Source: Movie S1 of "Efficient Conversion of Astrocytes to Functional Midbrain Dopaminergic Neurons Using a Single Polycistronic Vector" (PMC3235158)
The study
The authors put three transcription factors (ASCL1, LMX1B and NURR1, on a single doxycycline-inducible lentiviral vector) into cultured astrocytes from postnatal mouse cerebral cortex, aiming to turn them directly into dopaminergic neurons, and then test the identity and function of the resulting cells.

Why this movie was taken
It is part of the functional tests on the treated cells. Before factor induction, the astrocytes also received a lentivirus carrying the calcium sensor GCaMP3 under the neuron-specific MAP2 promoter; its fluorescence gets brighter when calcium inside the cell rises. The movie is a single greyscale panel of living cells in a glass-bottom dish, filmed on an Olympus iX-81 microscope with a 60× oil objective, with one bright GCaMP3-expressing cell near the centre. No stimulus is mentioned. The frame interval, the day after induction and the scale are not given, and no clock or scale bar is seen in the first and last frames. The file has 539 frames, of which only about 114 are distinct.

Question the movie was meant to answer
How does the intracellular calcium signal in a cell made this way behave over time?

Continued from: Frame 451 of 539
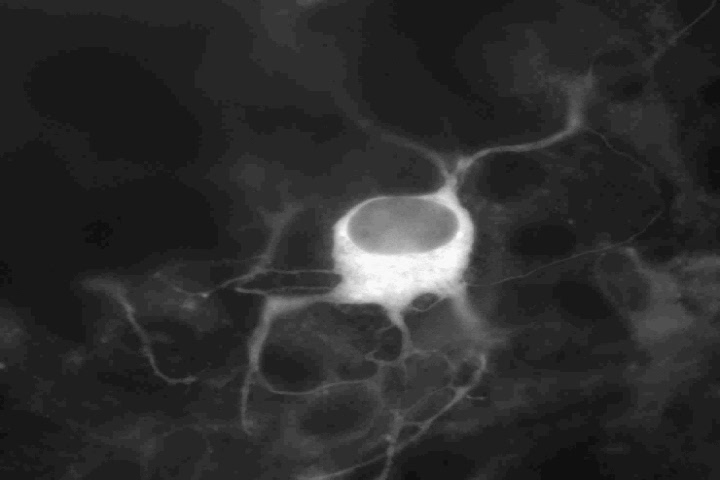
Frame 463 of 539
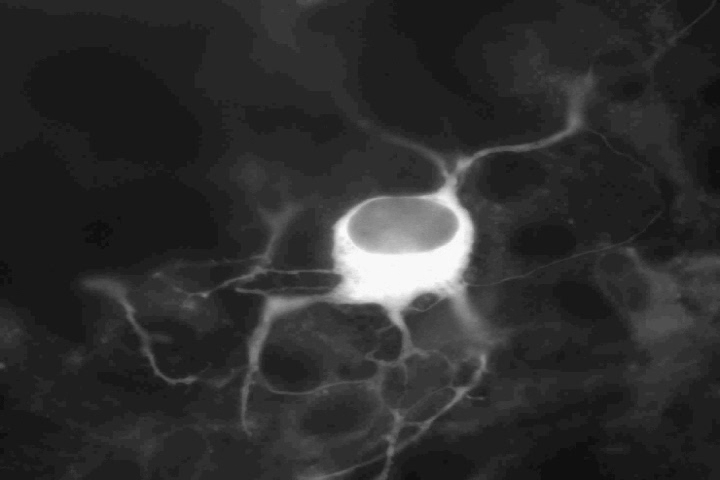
The cell has begun a fifth calcium rise. GCaMP3 brightens in two successive images: by about 10–12% in the lower processes, 8–10% in the far process and the sharp upper branch and 6% in the nuclear region, while the mottled cytoplasm below the nucleus becomes largely saturated again. All compartments move together and no wave is seen.

The same compartments respond in the same way each time, so the cell probably repeats one kind of event, most simply a burst of firing that opens voltage-gated calcium channels across soma and arbor. Synaptic drive or store release could still produce it.

This onset follows the fourth by about 108 movie frames, after gaps of about 96, 100–105 and 120–125, which supports a loose, slow recurrence from intrinsic pacemaking or network input. Beside the outer lower process, the neighbouring patch goes on brightening slowly and started before this rise, so the neighbours' change is not simply driven by the central cell's event.

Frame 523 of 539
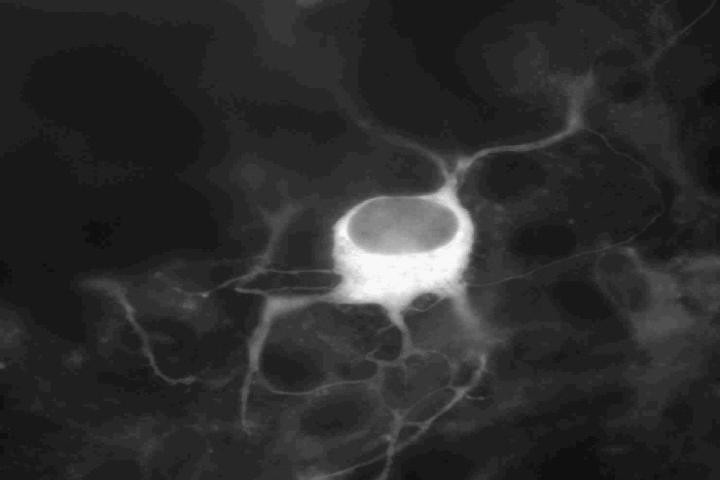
The cell completes its fifth calcium transient. GCaMP3 goes on rising to a peak around frames 473–480, then fades in the lower processes, the side branches, the far process and the upper branch, which lose half of their gain in about 15–20 frames and are nearly back to their starting level at the end. The nuclear region, after gaining about 10%, falls more slowly, and the cytoplasm below the nucleus turns mottled again in the later part.

The timing resembles the earlier events, but the peak is the smallest so far: background-corrected gains in the lower processes are about 25–40%, against 35–70% in the first. Smaller calcium loads, bleaching or a change in the responsive sensor pool could each contribute.

The cell thus shows recurrent, spontaneous calcium rises across soma and arbor. Firing remains the simplest cause, but without electrical recording or channel block, synaptic drive and store release stay open. The patch beyond the outer lower process brightens until about frame 477 and then stays raised, unlike the central cell's signal, which supports a separate and slower process in the neighbours.

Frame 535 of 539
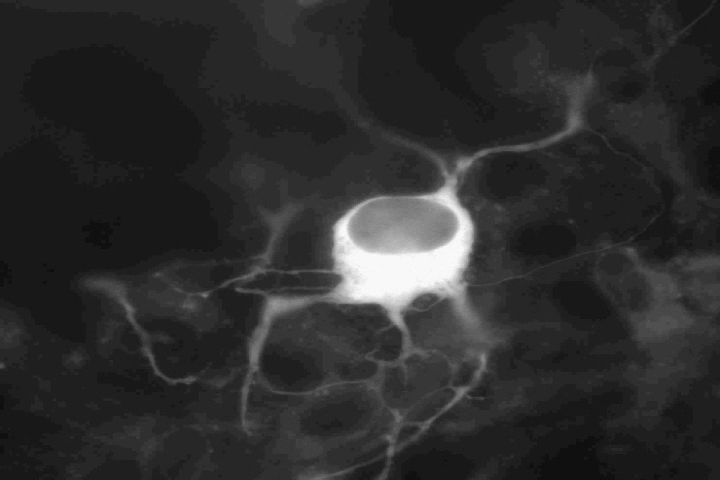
The cell probably begins a sixth calcium rise just as the movie ends. It is still in the tail of the fifth event for most of the interval. GCaMP3 then brightens across the whole cell in one new image: by about 10% in the side branches, 6–7% in the lower and far processes, 5% in the upper branch and 4% in the nuclear region, and the mottled cytoplasm below the nucleus returns toward saturation. The dim neighbours do not change.

This first step has the size and the cell-wide pattern of the first steps of earlier rises, so renewed calcium entry, most simply from firing, is likely, with synaptic drive or store release still open. Almost no movie remains to show a peak or decay, so the call stays provisional.

The onset follows the fifth by only about 78 movie frames, after gaps of about 96 to 125. If real, it supports recurrent spontaneous activity but loosens the rhythm, fitting irregular bursts or variable network input at least as well as a steady pacemaker.

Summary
The cell, from an astrocyte culture given ASCL1, LMX1B and NURR1, carries a branched, neuron-like arbor, and its GCaMP3 shows that the MAP2 promoter is active. Its calcium rises and falls in five complete transients, beginning near frames 25, 121, 223–229, 349 and 457, and a sixth probably begins at frame 535, too late to show a decay. Each complete rise climbs over about four or five distinct images, appears in the soma, all clear processes and the nuclear region without a visible wave, and decays more slowly. The processes lose half of their gain in roughly 15–30 movie frames, while the nuclear region usually takes about 36–41. The first transient is the largest; gains in the lower processes fall from about 35–70% to 25–40% by the fifth. Pumps, exchangers and the endoplasmic reticulum presumably return calcium to rest between events. A slow sinking of the baseline, shared with many dim neighbours, is probably bleaching or lamp decline. The arbor keeps its layout and the nucleus keeps excluding most sensor, so neither retraction nor gross damage explains the changes. From about frame 379, unlabelled neighbours among and beside the lower processes brighten one after another and stay bright.

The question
Calcium in this cell oscillates repeatedly without a stated stimulus: cell-wide rises peak near frames 45, 141, 247, 370 and 478, each followed by a slower decline. Onsets are about 96, 105, 120, 108 and perhaps 78 movie frames apart, a loose recurrence. Bursts of firing that open voltage-gated calcium channels are the simplest explanation, but synaptic input and store release remain possible; in striatal slices both neurons and astrocytes show slow spontaneous oscillations without action potentials (PMC3893197). True size and speed cannot be read, because the soma is saturated and the frame interval is unknown. The file's periodic image refreshes fall at other times than the rises, so compression does not create them. One cell's calcium signal demonstrates neither action potentials nor dopaminergic identity.

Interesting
1. The rises recur at similar but unequal intervals and shrink with time. This could be slow pacemaking or network input, with declining calcium loads or sensor. Confidence is high for the recurrence, low for the cause. Longer raw recordings with patch clamp, then tetrodotoxin, calcium-channel, synaptic or store blockers, would separate these.

2. The nuclear region clearly follows each rise, gaining about 13–26%, but usually peaks slightly later and decays more slowly than the thin processes. Soma volume and slow clearance may explain this, and blurred light from cytoplasm above and below the nucleus may contribute. Confidence is high for the pattern and low for true nuclear calcium. Unsaturated confocal imaging with a nuclear-targeted sensor would test it.

3. The neighbours' slow, stepwise brightening passes from one territory to the next around the lower processes (near frames 379–417, 411–447 and 441–477), out of step with the central cell. It could be an astrocyte calcium wave seen through weak sensor expression, or thin cells moving or changing focus. Confidence is moderate for the change and low for the cause. A calcium dye in all cells with gap-junction or ATP-receptor block would help.

4. The thin fibre looping from the end of the upper branch toward the soma barely follows the rises that fill the other processes. It may belong to another cell. It could still be this cell's axon with a weaker calcium signal; in rat nigral dopaminergic neurons the axon usually arises from a dendrite (PMC12039477). Confidence is low. Dye filling with ankyrin-G staining would decide.

